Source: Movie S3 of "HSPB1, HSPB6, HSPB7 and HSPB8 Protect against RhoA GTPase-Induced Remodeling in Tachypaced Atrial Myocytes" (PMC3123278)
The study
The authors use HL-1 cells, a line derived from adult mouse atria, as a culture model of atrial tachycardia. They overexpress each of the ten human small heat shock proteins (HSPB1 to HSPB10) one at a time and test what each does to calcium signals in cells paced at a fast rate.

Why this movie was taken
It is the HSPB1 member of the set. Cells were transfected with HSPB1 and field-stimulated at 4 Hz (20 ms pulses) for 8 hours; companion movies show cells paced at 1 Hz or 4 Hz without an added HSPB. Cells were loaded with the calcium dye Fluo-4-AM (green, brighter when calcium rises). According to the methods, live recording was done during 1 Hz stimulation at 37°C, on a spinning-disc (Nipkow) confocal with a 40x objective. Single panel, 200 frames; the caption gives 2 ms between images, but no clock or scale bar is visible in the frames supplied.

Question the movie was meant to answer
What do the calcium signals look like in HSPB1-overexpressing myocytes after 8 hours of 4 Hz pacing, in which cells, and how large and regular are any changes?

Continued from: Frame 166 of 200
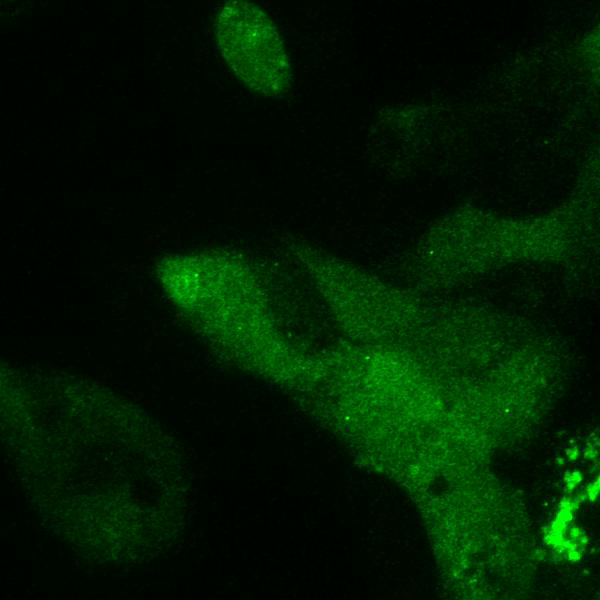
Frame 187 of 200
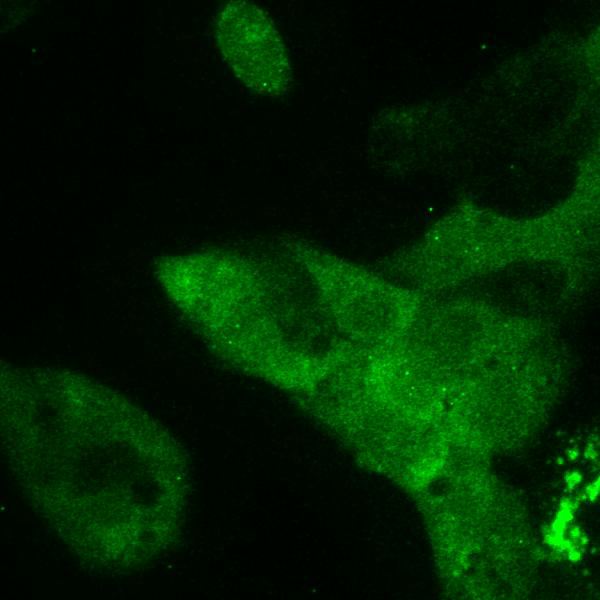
The myocytes finish clearing their sixth transient and fire a seventh. Fluo-4 falls smoothly to frame 183, then by 187 has jumped in the cluster, the attached neighbour and the large separate cell. This fits an onset near 185, so pacing has captured seven beats about 30 frames apart, with no obvious extra release between them.

The cluster is still dimming between frames 177 and 183, so SERCA and the exchanger use nearly the whole cycle there. A 4 Hz stimulus would return after only seven or eight frames, when on these beats the core still holds about four fifths of its rise and even the fast-clearing large cell about a fifth. Fast pacing would therefore probably leave calcium elevated between beats, a plausible source of the stress HSPB1 is meant to counter.

Cytoplasm again rings the wedge-shaped cell's dim nucleus, and the rounded area beside it is also dimmer than its surroundings, a further repeat of the second nucleus. The core's glow, well bounded during the decline, gives way to bright bands, and the neighbour's edge sharpens, probably through contraction. The oval cell stays silent.

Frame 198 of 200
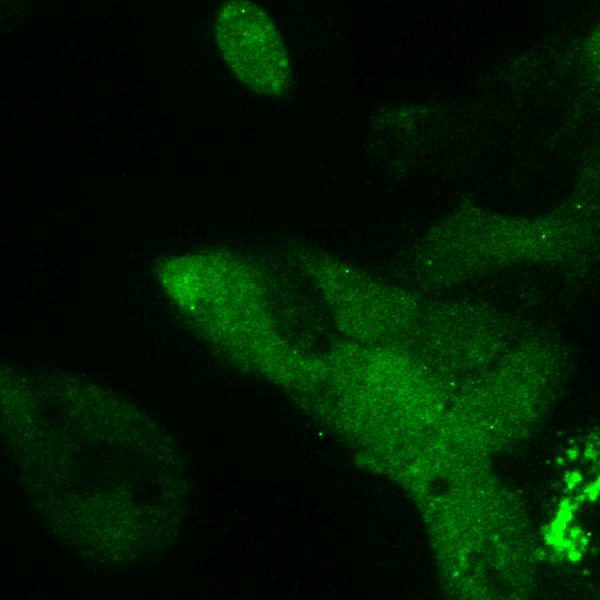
The myocytes complete their seventh release and turn to clearance, with SERCA and the exchanger again lowering cytosolic calcium. Fluo-4 is highest near frames 187–189, about 30 frames after the sixth peak. The large separate cell is clearly dimmer by 191, and the attached neighbour's thin edges follow, while the cluster's core stays bright to about 194 and is still above its surroundings at 198.

The wedge-shaped cell's nucleus nearly matches its cytoplasm by 189 and blends in by 191, a seventh repeat of delayed nuclear filling. The rounded area beside it fills by about 191 and then fades more slowly than the thin cytoplasm around it, as a second nucleus would. The cleft between that thin region and the adjoining lobe reopens, probably with relaxation.

Responding HL-1 cells therefore keep regular transients, synchronous to within a frame, after 8 hours at 4 Hz. Rise sizes in the main responding cells vary by only about 3–10% over the seven beats, without alternation. The oval cell stays silent. This fits protection by HSPB1, but showing it needs amplitudes compared with paced cells without added HSPB1.

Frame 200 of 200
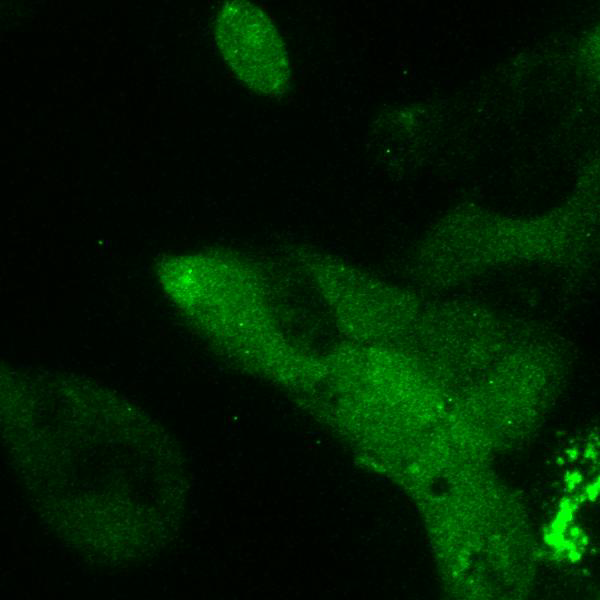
The myocytes are still clearing their seventh transient when the movie ends, with SERCA and the exchanger removing calcium slowly. Fluo-4 falls only slightly over these three frames, less than the illumination flickers from frame to frame. The wedge-shaped cell and the attached neighbour lose about a tenth of their signal, while the large separate cell is already back at its floor and the cluster's core remains brightest. The neighbour's point blunts again, as on earlier beats, probably as its myofilaments relax. No new release begins, as expected: at about 30 frames per beat, the eighth would come near frame 215.

Seven captured beats show that these cells still couple stimulus to calcium release after 8 hours at 4 Hz, but under what is probably 1 Hz test pacing. They do not show how the cells coped during the fast pacing itself. The very dim cell beyond the neighbour has also risen on all seven beats, by about half its resting signal, so its dimness reflects little dye or a poor focal position, not lack of response. Only the oval cell is silent. Whether HSPB1 preserved transient size still depends on the control cells.

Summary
Each stimulus depolarises the HL-1 cells, and calcium entry through L-type channels is known to trigger release from the sarcoplasmic reticulum. SERCA and the sodium-calcium exchanger then remove it. Fluo-4 shows seven such cycles, with onsets near frames 5, 35, 65, 95, 125, 155 and 185. If each follows a 1 Hz stimulus, frames are about 33 ms apart and the movie lasts nearly 7 s; the captioned 2 ms would imply an implausible 17 beats per second.

The cluster, its attached neighbour, the large separate cell and a very dim cell beyond the neighbour rise within a frame of each other. The wedge-shaped cell and neighbour lead, and the cluster's lobe and trailing extension start about one frame later on every beat. The large cell rises fastest and clears within about 12 frames; the cluster's core takes most of the cycle. The wedge-shaped cell's nucleus lags behind its cytoplasm. Dark patches shift and return with each beat, probably through contraction. The movie ends during the seventh decline. HSPB1 itself is never visible.

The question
Partly answered. After 8 hours at 4 Hz, the responding myocytes still produce regular transients every 30 frames, with no dropped or extra beat. Fluo-4 rises to about 2.6 times rest in the neighbour, 2.2 in the large cell and 1.4–1.7 in the core, lobe and trailing extension, but little at the cluster's bright tip. Rise sizes in the main responding cells vary by only about 3–10% between beats, without alternation. Frame 96 shows a strong fourth upstroke and frame 155 an earlier moment of the sixth, so their difference in brightness is not alternation. Frames 48 and 200 show cells during decline. The oval cell shows no transient.

Measured the same way, the typical peak is about 1.8 times rest here, 3.0 in the 1 Hz movie and 1.4 in the 4 Hz movie without added HSPB, where the rise is also slower. That order fits partial protection, and earlier work reports that HSPB1 limits calcium-transient loss in fast-paced HL-1 cells (PMC5465041). These are single fields with different dye brightness, the last partly saturated, and transfected cells are not identified, so this movie alone cannot prove it.

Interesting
The wedge-shaped cell's nucleus is dimmer than its cytoplasm at frames 96 and 155 but matches or exceeds it at 48 and 200. Several other rounded areas, in the thin region, core, lobe and neighbour, fill late and clear slowly in the same way, so they are probably nuclei too. In rat ventricular myocytes, calcium reaches the nucleus largely by diffusion through nuclear pores, with a delay and slower decay (PMC6373492), which could filter beat-rate signals reaching gene regulation. I am confident of the lag, less of its mechanism here. A nuclear stain, line scans and a nucleus-targeted calcium sensor would test it.

The oval cell stays bright yet silent. It may be inexcitable, calcium-overloaded or dying, or simply rich in dye; I am sure only of the missing response. Ratiometric calcium imaging, a viability dye, a voltage dye and a caffeine pulse would separate these.

The large separate cell rises fastest and dims first on every beat, while the cluster's core lags. This order is reliable, but faster pumping or exchange is a guess, since thickness, dye load and contraction could contribute. Normalised decay traces with contraction blocked, then SERCA or the exchanger inhibited, and staining for HSPB1 could test whether clearance tracks expression. The one-frame delay in the lobe and trailing extension may reflect slower excitation or conduction; faster imaging with a voltage dye and a gap-junction blocker would tell.

